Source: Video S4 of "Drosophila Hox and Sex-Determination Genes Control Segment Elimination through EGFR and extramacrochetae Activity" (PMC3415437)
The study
The authors film the abdomen of living Drosophila pupae to learn why the seventh abdominal segment (A7) develops differently in males and females, comparing it with the neighbouring A6 and testing Hox, sex-determination and signalling genes. The adult abdominal epidermis comes from histoblasts, small diploid cells in nests among large polytenic larval epidermal cells.

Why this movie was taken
It follows the histoblasts in a male pupa with no experimental change to the genes under study. Genotype (p)esg-Gal4 UAS-GFP: histoblasts are permanently labelled with GFP (green), because esg expression itself fades in late pupae. Single panel, confocal maximum projections; posterior is up and A7 is at the top, with more anterior segments below. The caption gives about 32-42 h after puparium formation. Methods state 10 min between frames, but 85 frames would then span 14 h, so the exact interval is unsure. No clock or scale bar is visible in the first and last frames.

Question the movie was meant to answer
How do the histoblasts of male A7 behave over this period, compared with those of more anterior segments?

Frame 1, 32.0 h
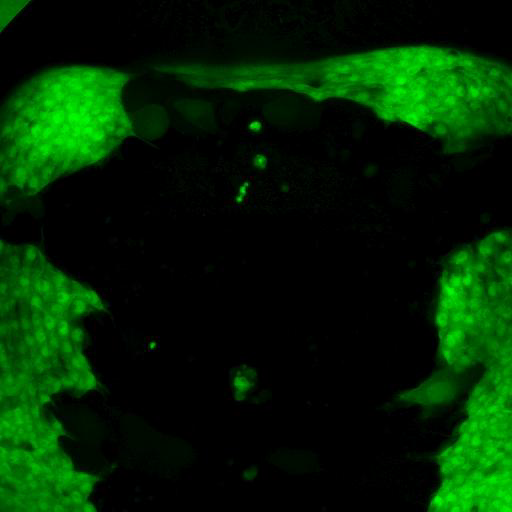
The dorsal abdomen of this male pupa is partway through replacing its larval skin with an adult one. The histoblasts, marked by permanent esg-driven GFP, form sheets of small, tightly packed diploid cells on each flank. The largely unlabelled midline between them should still be covered by large polytenic larval epidermal cells, a few of which probably account for the big, faint profiles. From other work, histoblasts proliferate and spread as larval cells extrude basally, die and are engulfed by haemocytes, until left and right sheets meet at the dorsal midline. Fine protrusions at the sheet margins fit active spreading here, and the scattered bright bodies in the gap may be cell debris or haemocytes that have engulfed it.

The segments are not in step. From one flank, A7 histoblasts already reach most of the way across the midline as a thin strip along the posterior edge, its cells elongated along the left-right axis, but the strip fades out over a large larval cell before joining the other flank. The more anterior sheets remain far apart. Within each flank, the anterior nests have largely merged, but A7 is still mostly separated from A6 by larval territory.

Adult males lack a visible A7, so the question is whether its histoblasts follow the programme of their anterior neighbours or diverge, for example by dividing less, dying, extruding or moving away. One frame cannot distinguish these.

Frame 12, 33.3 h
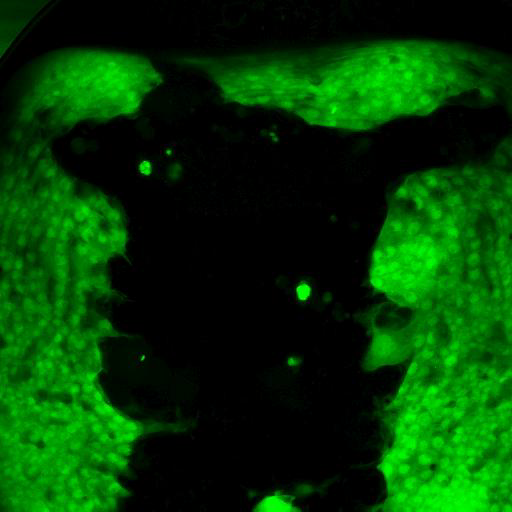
The anterior histoblast sheets are closing on the midline, and the gap between their leading edges has narrowed by roughly a quarter to a third in this interval. Marginal cells extend and retract thin protrusions, consistent with active crawling, though division probably supplies much of the new area. The large labelled cell on one flank, likely larval given its big nucleus, loses its long process and rounds up as histoblasts close in around it; it has not yet left the epithelium.

Larval cells are meanwhile being lost around A7. Most of the big, faint cells lying against its midline strip disappear during this interval, while small round bodies and bright granules sit nearby, which fits larval cells shrinking, extruding and breaking up.

A6 also spreads posteriorly. On one flank it joins A7 by about 32.7 h, whereas on the other a shrinking strip of larval territory still separates them.

A7 behaves differently: on the flank where it has joined A6 it becomes shallower along the anterior–posterior axis, by about a third, perhaps through compression, rearrangement or tissue shifting around the abdomen's curve. Its midline strip thickens from the other flank, while a large dark larval cell still separates the two sides. I see no clear A7 histoblast loss.

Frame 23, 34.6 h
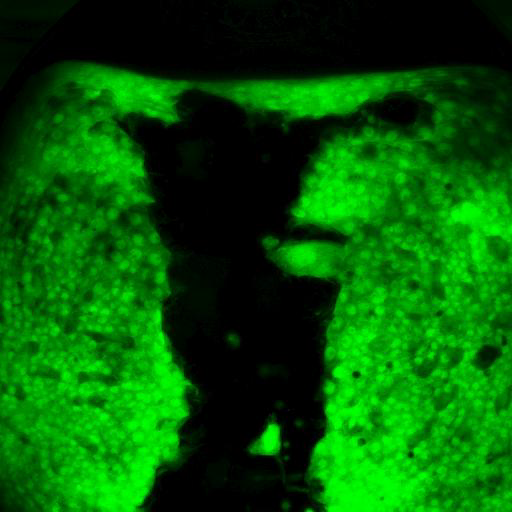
The histoblast sheets advance steadily on the midline, replacing larval territory fast enough that the gap between the A6 and more anterior margins roughly halves. Those margins become straighter, as rows of edge cells move forward together. A6 and A7 meet on the second flank by about 33.4 h, leaving a small unlabelled island there, probably larval cells not yet extruded.

A7 keeps flattening along the anterior–posterior axis, now on both sides. A6 and the tissue in front of it move posteriorly while A7's posterior edge shifts anteriorly, but much less. The larval cells and bright bodies in the gap travel posteriorly too, so the whole dorsal epithelium is flowing toward A7, which appears squeezed against the rear edge, although some of it may be curving out of view. In anterior segments, larval cells are known to crawl posteriorly before turning to the midline (PMC3314956), so histoblast spreading need not drive this flow alone. Around 34.5 h A7's two sides join through a very thin link behind the persisting dark cell. There is still no obvious A7 cell death or extrusion.

The large labelled cell has not left; it re-extends toward the midline and elongates as a cleft opens between it and A6, so its rounding did not lead to extrusion. A nearby bright body fades, perhaps debris being degraded.

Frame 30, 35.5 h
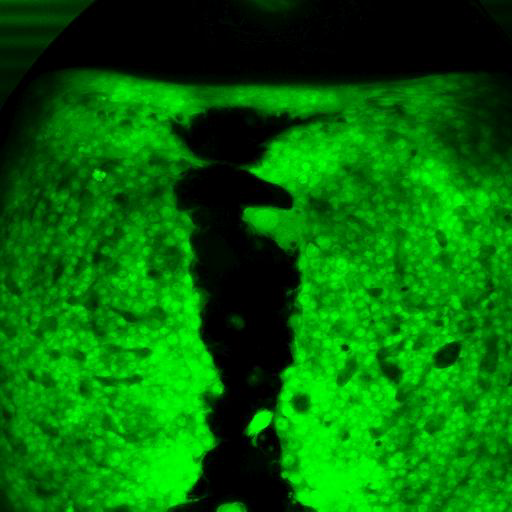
The anterior sheets keep closing, at an absolute pace no faster than before, and A6 makes its first midline contact: pointed tongues of histoblasts from both flanks advance and, by 35.5 h, join through a thin bridge, splitting the larval territory in two. Farther forward the gap narrows by roughly 35–50%. An unlabelled patch well inside one sheet shifts medially about as far as the margin, so whole sheets are translating as well as adding cells at the edge.

The island of larval territory between A6 and A7 collapses to a cleft and then nearly closes, probably as its cells shrink or extrude. A7 is now clearly continuous behind the midline dark cell. Its thin link there thickens two- to threefold while the band on either side thins by about a quarter, so A7 is evening out into a uniformly shallow strip. A lone speckled body appears near the A6–A7 region of one flank at about 35.2 h; it may be debris or a haemocyte, and does not show A7 loss.

The large labelled cell persists, carried posteriorly alongside A6. Among the bright midline bodies, one extends and retracts processes, so it is a living cell, possibly a haemocyte, rather than debris.

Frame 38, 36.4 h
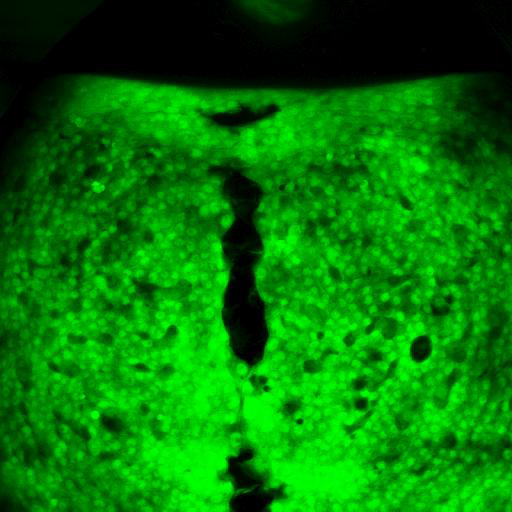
The two flanks are now fusing at several points along the dorsal midline, pinching the larval territory into separate pockets. The A6 bridge thickens into a broad band. Further forward, a second contact forms by about 35.9 h and lengthens into a seam, while the gap between narrows by more than half, fastest before 36.0 h. Fine labelled threads crossing it are probably protrusions reaching across. An unlabelled patch deep in one flank again moves medially with its margin, supporting whole-sheet movement.

In A7, the dark territory shrinks to a slit, mostly because its anterior border moves posteriorly; its larval cells have probably contracted or extruded. The band behind hardly thins further. New speckles near A6–A7 on both flanks could be cell fragments, but I see no clear A7 histoblast loss.

The large labelled cell rounds at the margin by 36.0 h, then becomes indistinguishable, perhaps extruded or covered. The bright midline cell merges with a flank's edge, weakening my haemocyte suggestion.

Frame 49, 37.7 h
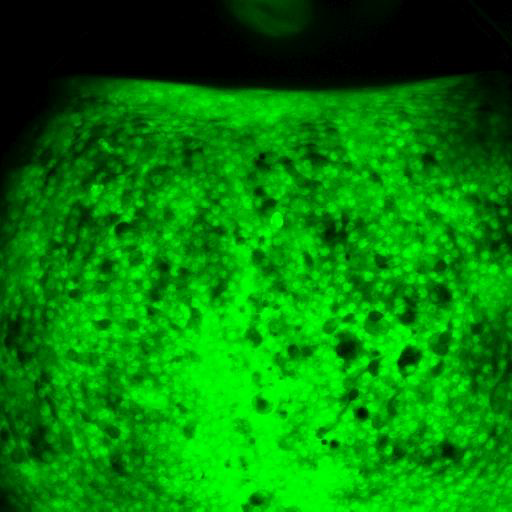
The histoblasts complete dorsal closure in view, replacing the last exposed larval territory with continuous adult epithelium. The long midline gap first beads into pockets by 36.6 h as opposing bulges meet, then zips shut through several closing points. One pocket remains at 37.0 h and none by 37.2 h, so the final larval cells have probably shrunk or extruded basally.

A7's own slit seals by about 36.9–37.0 h, joining it to A6 across the midline. A7 is now a shallow posterior band of cells drawn out left to right, while rounder, anterior-type cells reach close in front of it. Flattening does not stop with fusion: on one flank the hindmost band, A7 with probably the rear margin of A6, loses nearly half its depth in this interval, while tissue farther forward keeps its length and moves posteriorly. The shortening is therefore local to the A7 region. Compression, cell rearrangement or loss of cells from the sheet could each produce it. I see no clear A7 extrusion, but labelled cells sinking beneath labelled neighbours would be hard to recognise in projection.

Round unlabelled profiles appear, change and vanish within the closed sheets, while a few persist. They are probably haemocytes or extruded larval cells indenting the epithelium from below, though brief gaps or sensory-organ cells are possible.

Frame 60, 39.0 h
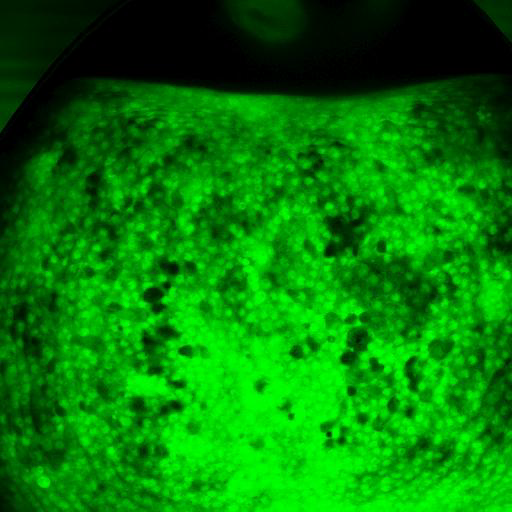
The epidermis stays closed, and the visible activity shifts from surface spreading to unlabelled bodies within or against it. Two large ones in one flank hold nearly the same position until about 38.5 h. One then breaks up into smaller profiles, while the other narrows. In a projection, labelled cells lying over an unlabelled body would still show, so these profiles must thin or part the sheet rather than simply lie beneath it. Haemocytes, perhaps carrying engulfed larval remains, or fat-body cells pressing from below could do this, and local gaps in the sheet are not excluded. A thin unlabelled process from a smaller body largely disappears by 39.0 h, consistent with a mobile cell.

Similar profiles gather in rough longitudinal rows on both sides of the midline, one darkening abruptly at about 38.3 h, perhaps following internal anatomy such as the dorsal vessel. A dim area of A6 appears by 38.4 h and persists, but histoblasts remain visible within it, so it is not a hole.

A7 remains a shallow band of transversely elongated cells. Its posterior edge shifts slightly anteriorly and rounder cells sit close in front. The hindmost band still loses about a quarter of its depth, so flattening has slowed but not stopped, with no clear A7 extrusion yet.

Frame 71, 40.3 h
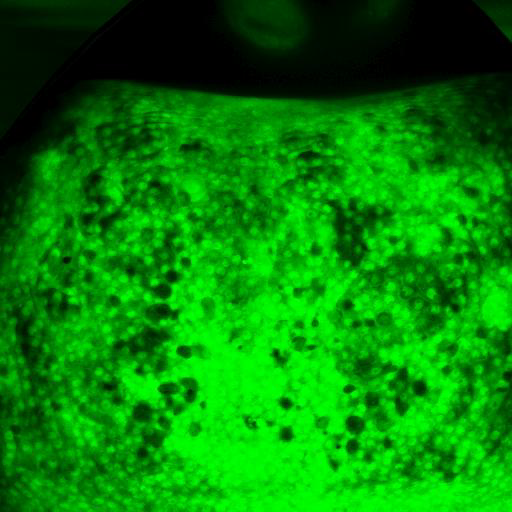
The closed epidermis holds while the pattern of unlabelled bodies pressed into it keeps changing. The row on one side of the midline weakens at about 39.1–39.3 h, again at 39.7 h and at 40.2 h, and each time returns in nearly the same place within one or two frames. An elongated body in that segment's other flank becomes compact by 39.5 h, fades at 39.7 h, returns, and is lost at 40.2 h; a pair nearer the midline persists to about 39.5 h before shrinking unevenly. Bodies that reappear together in place argue against a column of independently wandering haemocytes. Deeper structures, such as the heart, fat body or cells attached to them, intermittently pressing on the epidermis fit better, although individual bodies may still be haemocytes.

A7 remains a shallow band. Just in front of it, transverse dark slits and fine lines become more distinct, particularly by 40.3 h, yet the distance from these cells to the posterior edge hardly changes. Flattening has therefore stopped by about 39 h, and the slits need not mean fresh compression; the sheet may be creasing, or cells may be leaving gaps. A7 could now be losing cells, but no individual extrusion can be followed. The dim A6 area still contains histoblasts, so the epithelium there remains intact.

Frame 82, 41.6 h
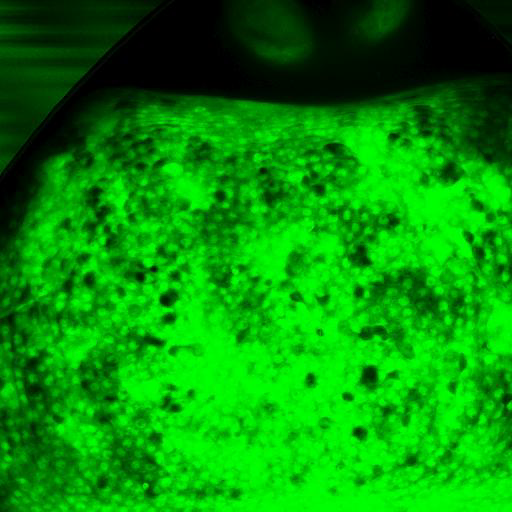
The epidermis stays continuous while the unlabelled bodies pressed into it again switch between arrangements. The row beside the midline weakens at about 40.7 h, returns by 40.8–40.9 h, shrinks sharply at about 41.0 h and partly reappears in nearly the same place by 41.5–41.6 h. When it fades at 40.7 and 41.0 h, bodies cluster nearer the midline instead. The dark elongated patch in A6 similarly lightens at 40.7 h, returns at 40.8 h and is much reduced from 41.0 h, with labelled histoblasts visible there, so it was not lasting cell loss. A joined pair near A6 holds its place to 41.6 h. Coordinated loss and return suit internal structures shifting against the sheet better than haemocytes dispersing, although both may occur.

A7 remains a shallow band of transversely drawn-out cells. Its posterior edge shifts slightly anteriorly, but the tissue in front moves about as far and the whole field drifts sideways, so this is mostly movement of the abdomen rather than further loss of A7. The larger slits in front of it largely give way to rounder profiles from 40.6 h, which weakens the creasing suggestion for them. The finer transverse lines persist, so the cells keep their stretched shape without clearly shortening further. Some round profiles could mark extruding cells, but none can be followed out of the epithelium, so A7 loss remains unproven.

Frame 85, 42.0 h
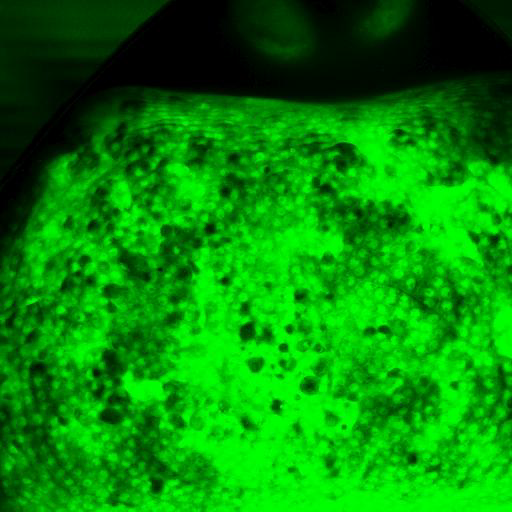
The epidermis stays intact while the unlabelled bodies switch arrangement in one quick burst. Just before, at about 41.8 h, the row beside the midline is distinct again; by 41.9 h it has largely gone, and a cluster of rounded bodies appears close to the midline, in front of A6, becoming sharper by 42.0 h. The row and a near-midline cluster have now replaced one another more than once, while the histoblast sheet itself barely moves during the switch. Internal tissue shifting against the epidermis therefore explains this better than many haemocytes migrating at once, although what moves is unlabelled and unknown. The joined pair stays in place but resolves into two rounded bodies, which favours separate neighbouring cells. Where saturated signal recedes, individual histoblasts show beneath it, probably because labelled tissue moved away from the sheet.

A7 barely changes: its cells remain transversely drawn out in a shallow posterior band. Over the whole movie, then, A7 flattened before and during closure and more slowly until about 39 h, unlike the broad, rounder-celled anterior sheets. A labelled posterior band persists at 42 h. In a companion side-view movie of the same genotype (Video S9, about 38–44 h), labelled cells drop below the A7 sheet, so delamination may already be under way here, hidden from above; this movie does not demonstrate it.

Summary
The adult abdominal epidermis forms as small histoblasts multiply and spread while large larval cells extrude and die (known from other work). Here, GFP-labelled histoblast sheets advanced from both flanks with protrusive edges. Displacement of patches deep inside them shows that whole sheets moved. At 32.0 h an A7 strip reached most of the way across the posterior midline, while the anterior sheets were far apart. A6 joined A7 on one flank by about 32.7 h and on the other by about 33.4 h, and A7's two sides linked at the rear edge around 34.5 h. Meanwhile A6, the tissue in front and the larval cells flowed posteriorly, and A7 flattened along the anterior–posterior axis. A6 bridged the midline by 35.5 h, further contacts pinched the larval territory into pockets, and A7's slit sealed by about 37.0 h. Closure was complete by 37.2 h. Flattening of the A7 region continued through closure and stopped by about 39 h. From then to 42.0 h the epidermis stayed continuous, with A7 a shallow band of transversely elongated cells. Unlabelled bodies indenting or parting the sheet repeatedly switched arrangement. Clock times are approximate because the frame interval is uncertain.

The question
The movie answers this partly. Male A7 histoblasts join across the midline and fuse with A6, but do not build a broad segment. A7 goes from deep flank sheets at 32.0 h to about half that depth by 34.6 h, shortens further until about 39 h, and is still a thin strip at 42.0 h. Anterior sheets instead expand into broad fields of rounder cells. Cell loss, reduced division, rearrangement, compression and curving out of view could all contribute. The caption of companion Video S1 says male A7 nests already have fewer cells than anterior ones by 27 h, and in side-view Video S9 (same genotype, about 38–44 h) labelled cells drop below the A7 sheet. I could not follow any A7 extrusion here, but a projection from above would hide labelled cells beneath labelled neighbours, so this is not evidence against it. After fusion no marker separates A7 from A6, so A7's extent is inferred from position and cell shape.

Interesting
1. A7's strip nearly crosses the midline at 32.0 h, well before A6. A7 may have less larval territory to cross, or its cells may be pulled transversely. The early advance is fairly certain, its cause is not. Comparing female A7, with larval cells and junctions marked, would test this.

2. A7 flattens as A6 moves posteriorly. At 36.4–37.7 h on one flank the shortening is confined to the hindmost band while tissue in front keeps its length. A6 may compress A7, A7 may shrink or lose cells and draw A6 in, or larval cells moving posteriorly may carry both. The association is clear, causation uncertain. Laser cuts at the border, with a segment-specific marker and cell tracking, would separate push from pull.

3. From about 38.3 h, unlabelled bodies line up beside the midline; the row then fades and returns in nearly the same place several times, more than once with a near-midline cluster appearing while it is gone. The recurrence is clear. Its cause may be the heart, fat body or attached cells shifting against the epidermis; wandering haemocytes alone fit less well. I have low to moderate confidence. Labelling heart, fat body and haemocytes separately in faster z-stacks would test this.

